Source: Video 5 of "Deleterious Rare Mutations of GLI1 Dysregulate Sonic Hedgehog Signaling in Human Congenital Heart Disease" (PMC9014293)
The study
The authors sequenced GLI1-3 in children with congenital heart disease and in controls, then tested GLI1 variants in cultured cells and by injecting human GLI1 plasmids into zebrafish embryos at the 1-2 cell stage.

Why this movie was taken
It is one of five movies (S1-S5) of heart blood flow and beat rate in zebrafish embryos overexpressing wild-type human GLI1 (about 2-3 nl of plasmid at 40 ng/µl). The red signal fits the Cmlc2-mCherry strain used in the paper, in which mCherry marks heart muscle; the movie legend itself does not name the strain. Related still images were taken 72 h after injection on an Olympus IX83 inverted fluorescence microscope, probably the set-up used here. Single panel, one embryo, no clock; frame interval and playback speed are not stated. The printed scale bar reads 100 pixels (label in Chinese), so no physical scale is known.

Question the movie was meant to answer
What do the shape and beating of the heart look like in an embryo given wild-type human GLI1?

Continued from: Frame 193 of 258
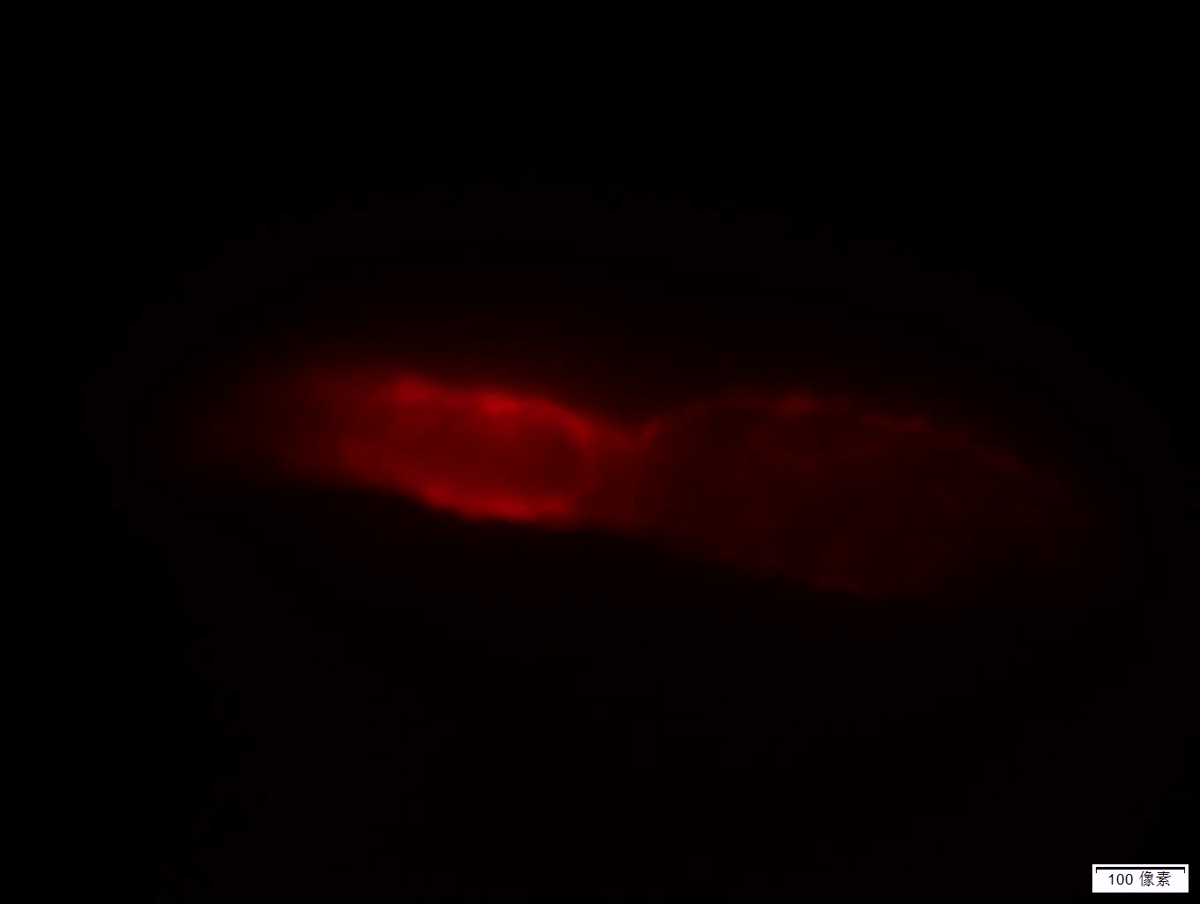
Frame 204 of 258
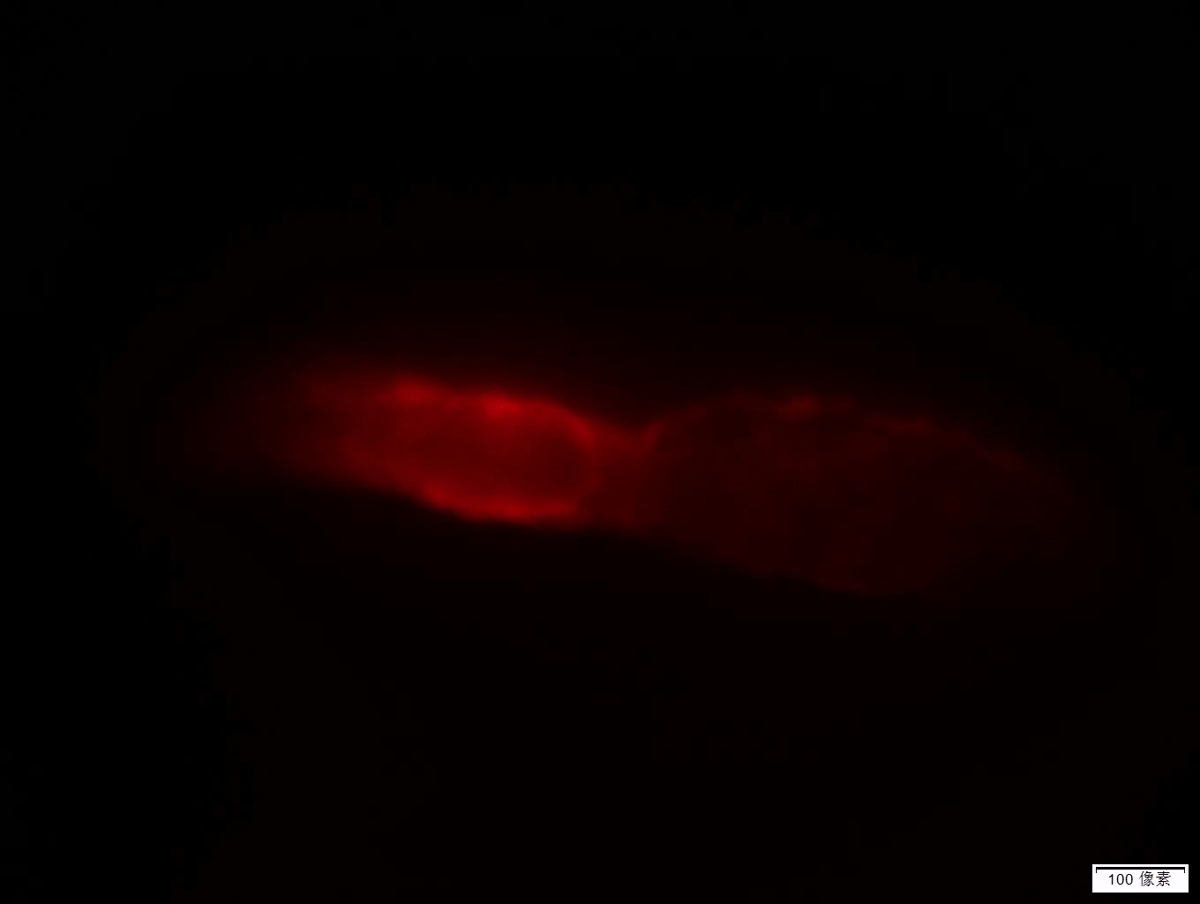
The heart rests from frame 193 to 203 and then shows what is probably the first trace of its next beat. Through 203 the ventricle keeps its length, open lumen and rounded canal end, and the canal notch and atrial wall hold still. At frame 204 the canal brightens slightly and its notch shifts a little, more than it varied during the rest, while the ventricular and atrial walls look softer. The ventricle has not shortened, and the atrial wall has not yet moved inward.

The same small shift preceded atrial contraction at frames 33 and 105, so atrial muscle is probably just beginning to shorten, although one frame is weak evidence. That would be a few frames sooner than the expected 208 to 210, and about as soon after the sixth beat as that beat followed the fifth.

The possibly early sixth beat has in any case been followed by about 20 frames of mechanical rest, so it was not the start of a rapid run. The pacemaker has probably just fired again, which mCherry cannot show directly.

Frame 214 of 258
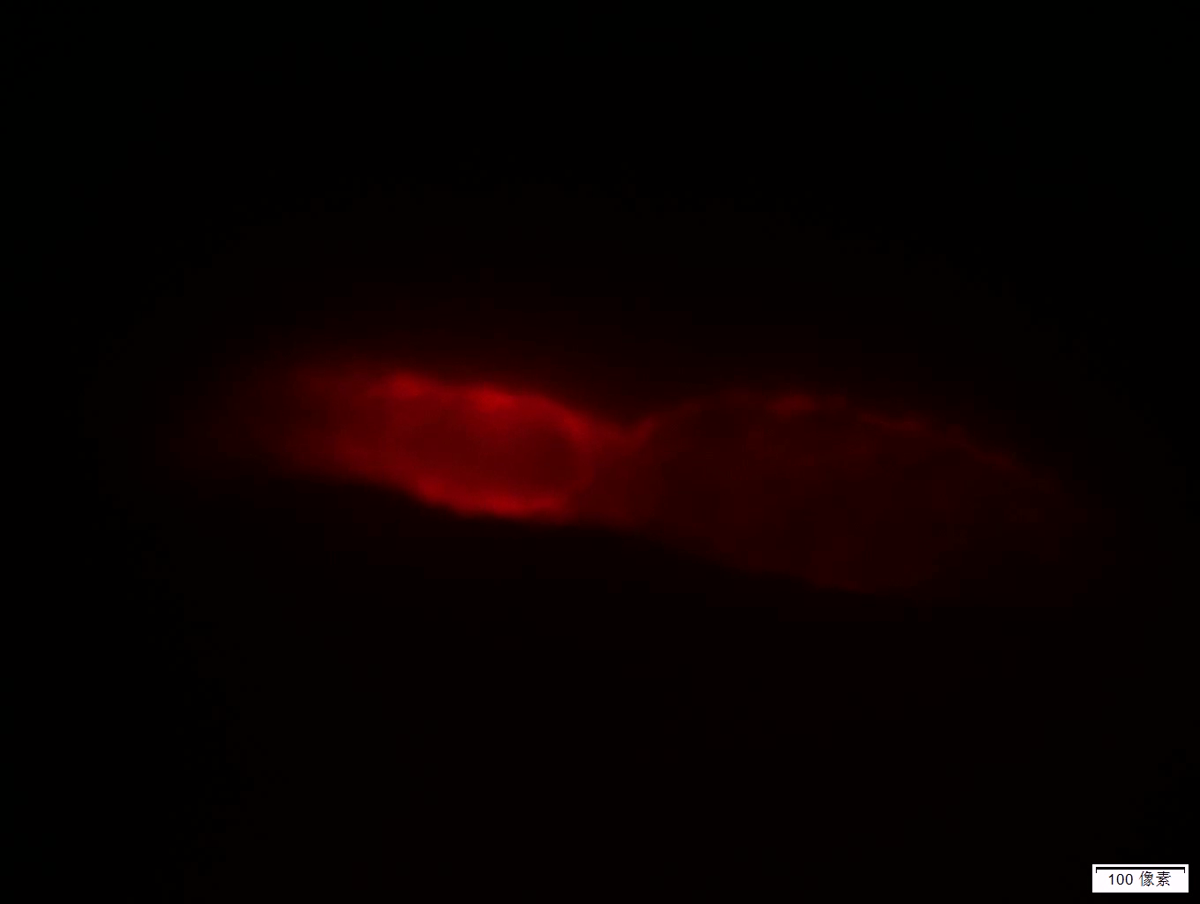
The heart makes its seventh beat, again atrium first. The slight change at 204 grows at 205 into a clear inward stroke of the upper atrial wall, which narrows the chamber by about a tenth. At 206 the canal is bright and broad beside a sharp atrial border, the look of late atrial contraction.

The ventricle follows. At 207 it is slightly elongated, at 208 its canal end draws back and its interior brightens, and by 209 it is shortest, with a puckered lower wall and the canal towed toward the outflow. It has largely relengthened by 211 and is nearly home at 214. Some dimmer lumen remains at 209, and the chamber's middle is a little wider than at rest, so emptying again looks small in outline.

Ventricular peaks near 145, 177 and 209 lie about 32 frames apart, against roughly 35 before. No compensatory pause followed the sixth beat, which fits a slightly faster pacemaker better than an isolated premature beat. Uneven frame capture could mimic this, and nothing here ties it to GLI1.

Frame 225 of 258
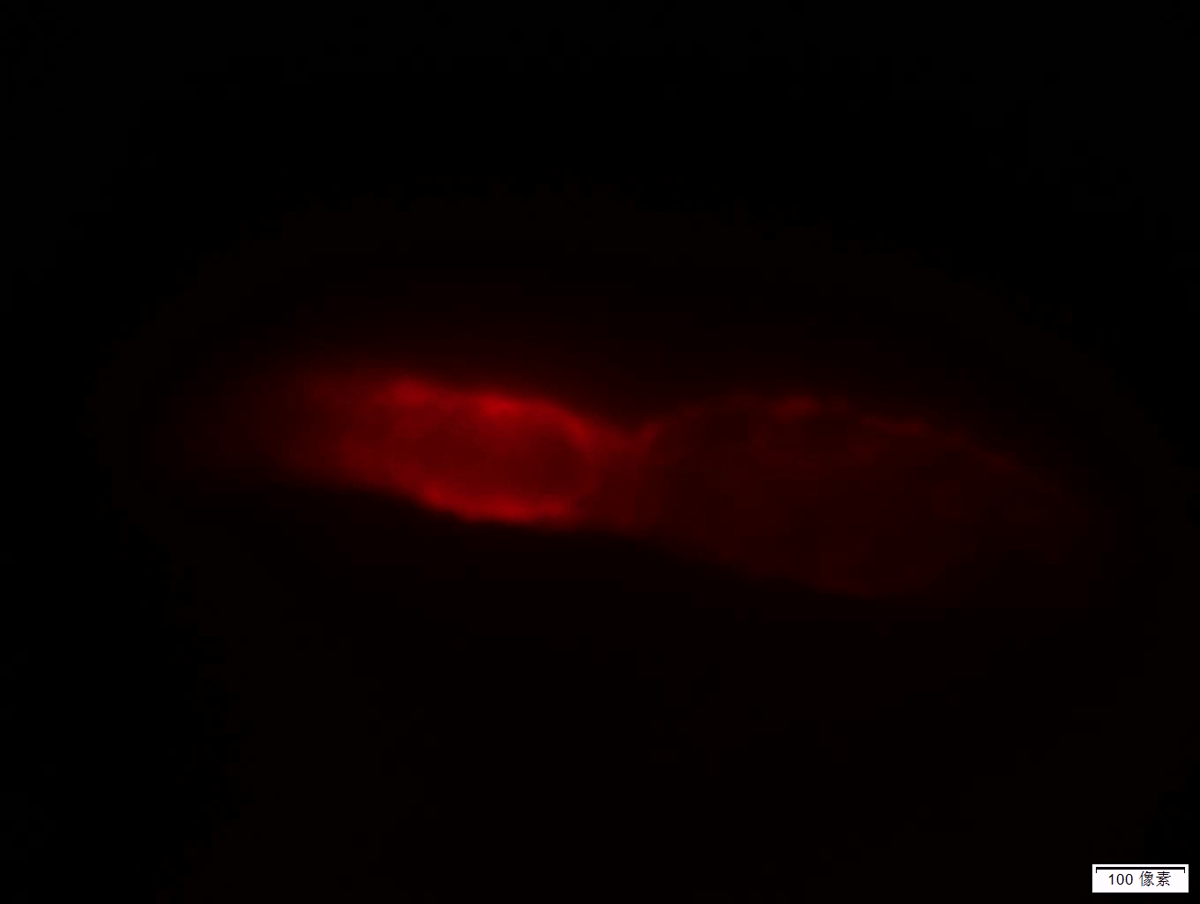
The heart finishes its seventh beat and returns to diastole. Between frames 214 and about 218 the ventricle and canal notch settle slightly further toward the atrium with almost no change in ventricular length, and both then hold still to 225. This is the same small, late tail seen after the fourth beat, so it again fits passive recoil of the heart in its attachments once the ventricular muscle has relaxed.

The ventricle keeps its dimmer, open lumen without widening, and the atrium stays wide with no sharpening beside the canal. Neither chamber shows an afterbeat, so the shorter spacing of the last two beats has not carried over into extra contractions, and the muscle still has a full mechanical rest after each one.

The pacemaker is probably between impulses. If the faster spacing persists, the atrium should contract near frame 236 to 239; a return to the older spacing would put it nearer 241.

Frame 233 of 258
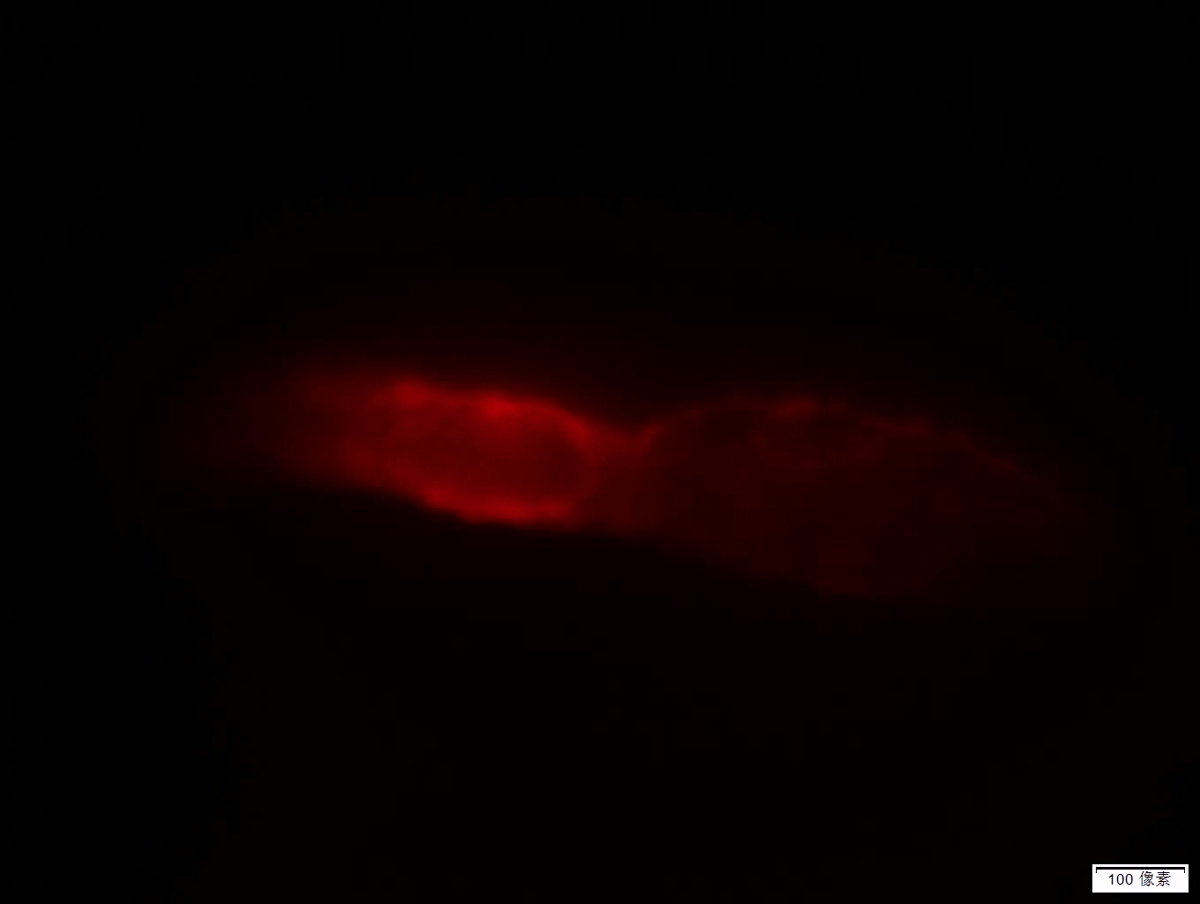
The heart stays in diastole from frame 225 to 233, with no contraction in either chamber. The ventricle holds its length, its rounded canal end and its dimmer, open lumen. The canal notch neither brightens nor broadens toward the atrium, and the atrial wall stays in its wide, relaxed position. Slight softening of the atrial wall is no larger than the flicker in earlier rests, although the trace of change at frame 204 that preceded a beat warns against dismissing such signs too firmly.

The recoil after the seventh beat has therefore ended, and the resting ventricle again shows no visible filling while the atrium is quiet. With gaps of only one or two frames, a twitch as long as the earlier ones would have been seen, so the faster spacing of recent beats has not shortened further. The pacemaker is probably still between impulses, and the atrial contraction expected from about frame 236 is not yet due.

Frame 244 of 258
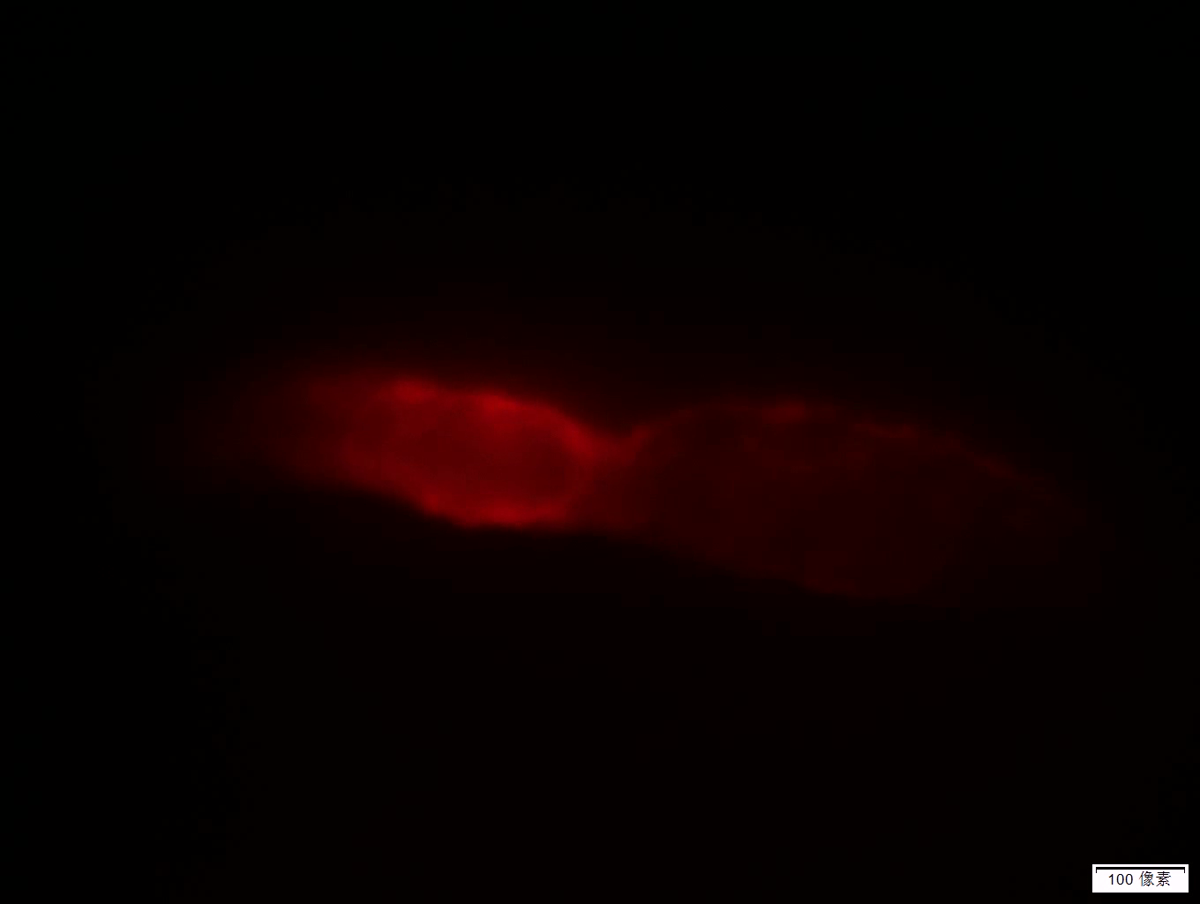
The heart makes its eighth beat, again atrium first, with another clear view of atrial systole. Both chambers rest through frame 239. At 240 the upper atrial wall is sharp and has moved inward while the lower wall holds, so the atrium is about a tenth narrower, and the canal is drawn toward it. The ventricle is still unshortened, so the atrium must be contracting actively, and it probably pushes blood through the canal. Frames 240 to 242 are the same repeated image, so they do not show how long the atrium held its contraction. The whole ventricle is displaced toward the atrium here but is no wider, so its filling cannot be read from that shift.

By 244 the atrial wall has sprung back. The ventricle's canal end is drawn toward the outflow, its interior is brighter, and its lower wall bulges slightly. That fits early systole, with peak shortening probably still to come, so the impulse has again crossed the canal after a delay of a few frames.

Atrial contraction comes about 36 frames after the last one, near the original spacing. The faster rhythm therefore did not persist, and the earlier idea of a faster pacemaker should be read as minor variation or a sampling effect.

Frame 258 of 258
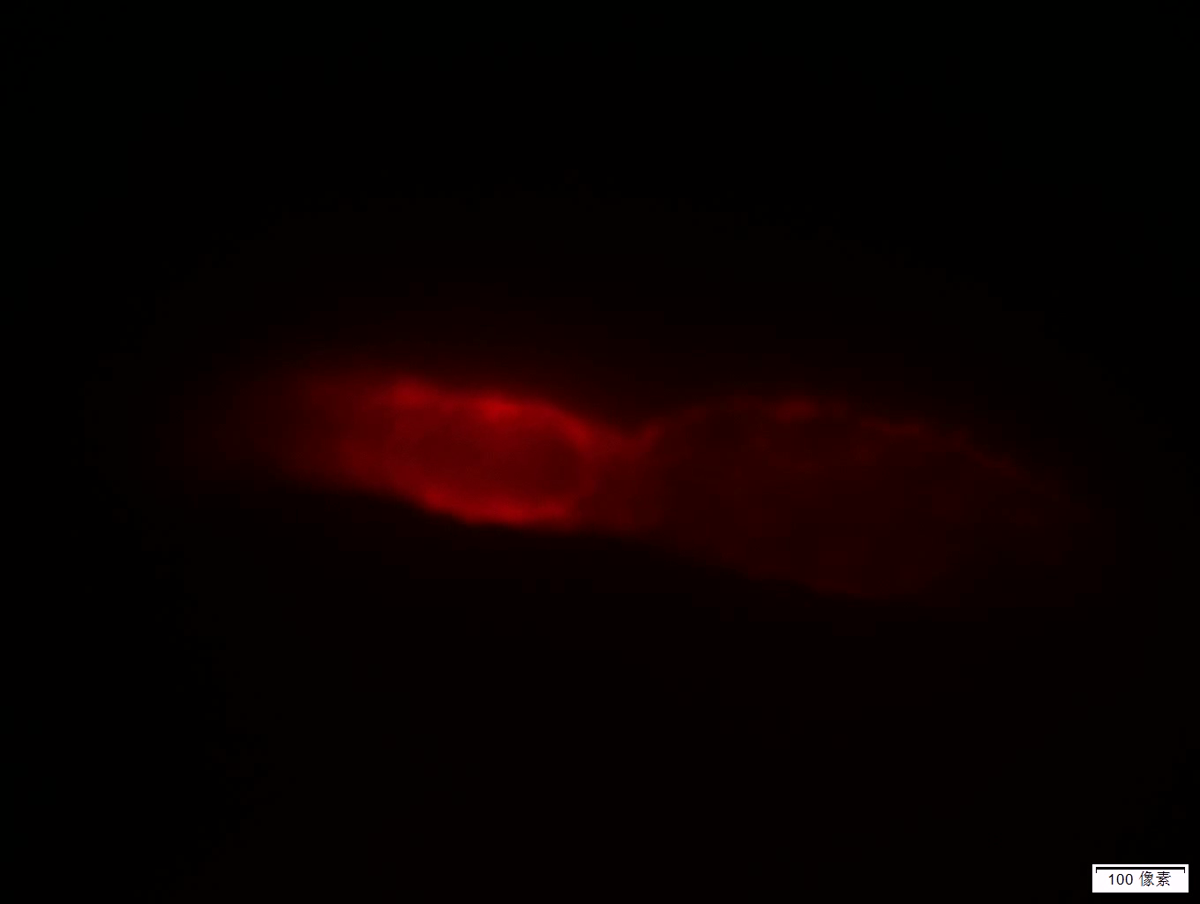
The ventricle completes its eighth beat and the heart returns to diastole. Systole deepens after frame 244, as expected: by 245 to 246 the ventricle is shortest, with its lower wall uneven and its interior bright, and its canal end is drawn furthest toward the outflow at 247. As in earlier beats, shortening is only about 5 percent and the chamber's middle widens slightly, so much of the visible stroke is displacement. By 249 it has relengthened but stays displaced, with the canal towed along. It is almost home by 251, and both chambers hold still to 258 with no afterbeat. The interior dims again as the muscle relaxes and the walls presumably thin and separate.

Ventricular peaks from about frame 4 to 246 average roughly 35 frames apart, which supports minor variation around one pacemaker rhythm. This embryo, given wild-type GLI1, therefore keeps two coordinated chambers with apparently one-to-one conduction. Its ventricle shows little emptying in outline, the atrium is wide and the chambers lie nearly end to end. Whether those features, or the long rests, come from GLI1 needs the frame interval and a matched control.

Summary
The embryo's heart works as two pumps in series: excitation appears to start atrial contraction, cross the canal after a short delay and trigger the ventricle. Across 258 frames the heart makes eight such beats. The atrium's inward stroke is caught at frames 34, 107, 174, 205 and 240. Only its upper wall moves appreciably, narrowing the chamber by about a tenth. The first, third and fifth beats show just the late atrial phase, at about 1, 70 and 140. Ventricular shortening follows within a few frames, greatest near 4, 38, 74, 109, 145, 177, 209 and 246.

The ventricle moves more than it contracts. Atrial contraction shifts the whole ventricle toward the atrium, and ventricular contraction then slides it toward the outflow. Along its axis it shortens by only about 5 percent while its middle becomes about 6 percent wider, so its outline hardly shrinks. The beats lie about 32 to 36 frames apart, with no afterbeats. A slow drift of both chambers together is movement of the whole heart, not enlargement.

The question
The movie answers this partly. After wild-type GLI1 injection, this embryo has an atrium and ventricle separated by a distinct canal, and they beat in order with apparently one-to-one conduction. The atrium is wide, the chambers lie nearly end to end and a dimmer lumen remains at peak systole, though viewing angle and focus could contribute.

The supplement lists this movie as abnormal and S1 as normal. In S1 the chambers are compact, the heart's outline changes by roughly a quarter in each beat against about 3 percent here, and no rest is visible between beats. S1 beats about every 5.5 frames, this heart about every 35. If both were filmed at one rate, this heart is some six times slower, but no frame interval is given. Blood is unlabelled, so flow is only inferred, and one embryo cannot assign any defect to GLI1.

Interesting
First, the heart is still for roughly 60 to 65 percent of each cycle; motion fills about 11 to 13 of 35 frames. This fraction does not depend on playback speed, and S1 shows no such rest. A slow pacemaker is the simplest cause. In zebrafish, Hedgehog signalling limits the number of inflow pacemaker cardiomyocytes, but there it was loss of signalling that slowed the heart (PMC12863301), so any link to extra GLI1 is a guess. Anaesthesia or cooling could also contribute. Timed recordings with matched controls and calcium imaging would test this.

Second, ventricular pumping looks weak. A chamber that shortens slightly while widening may be changing shape or rotating more than emptying. I am confident of the outline, but less so of the volume, because walls could close in depth. For comparison, three-day larvae normally eject about half of ventricular volume (ejection fraction about 50 to 57 percent, PMC13262856). Fast light-sheet volumes with labelled red cells would decide.

Third, the outward shift of the ventricular wall before each shortening is mainly displacement of the whole chamber. The ventricle lengthens by about 2 percent late in atrial contraction and widens by no more than about 1 percent, so filling from the atrium is small or hidden in depth.

The sixth and seventh beats come slightly early, about 32 frames apart. Two frames in every ten repeat a neighbouring image and others may be missing, so I have low confidence in a biological cause.

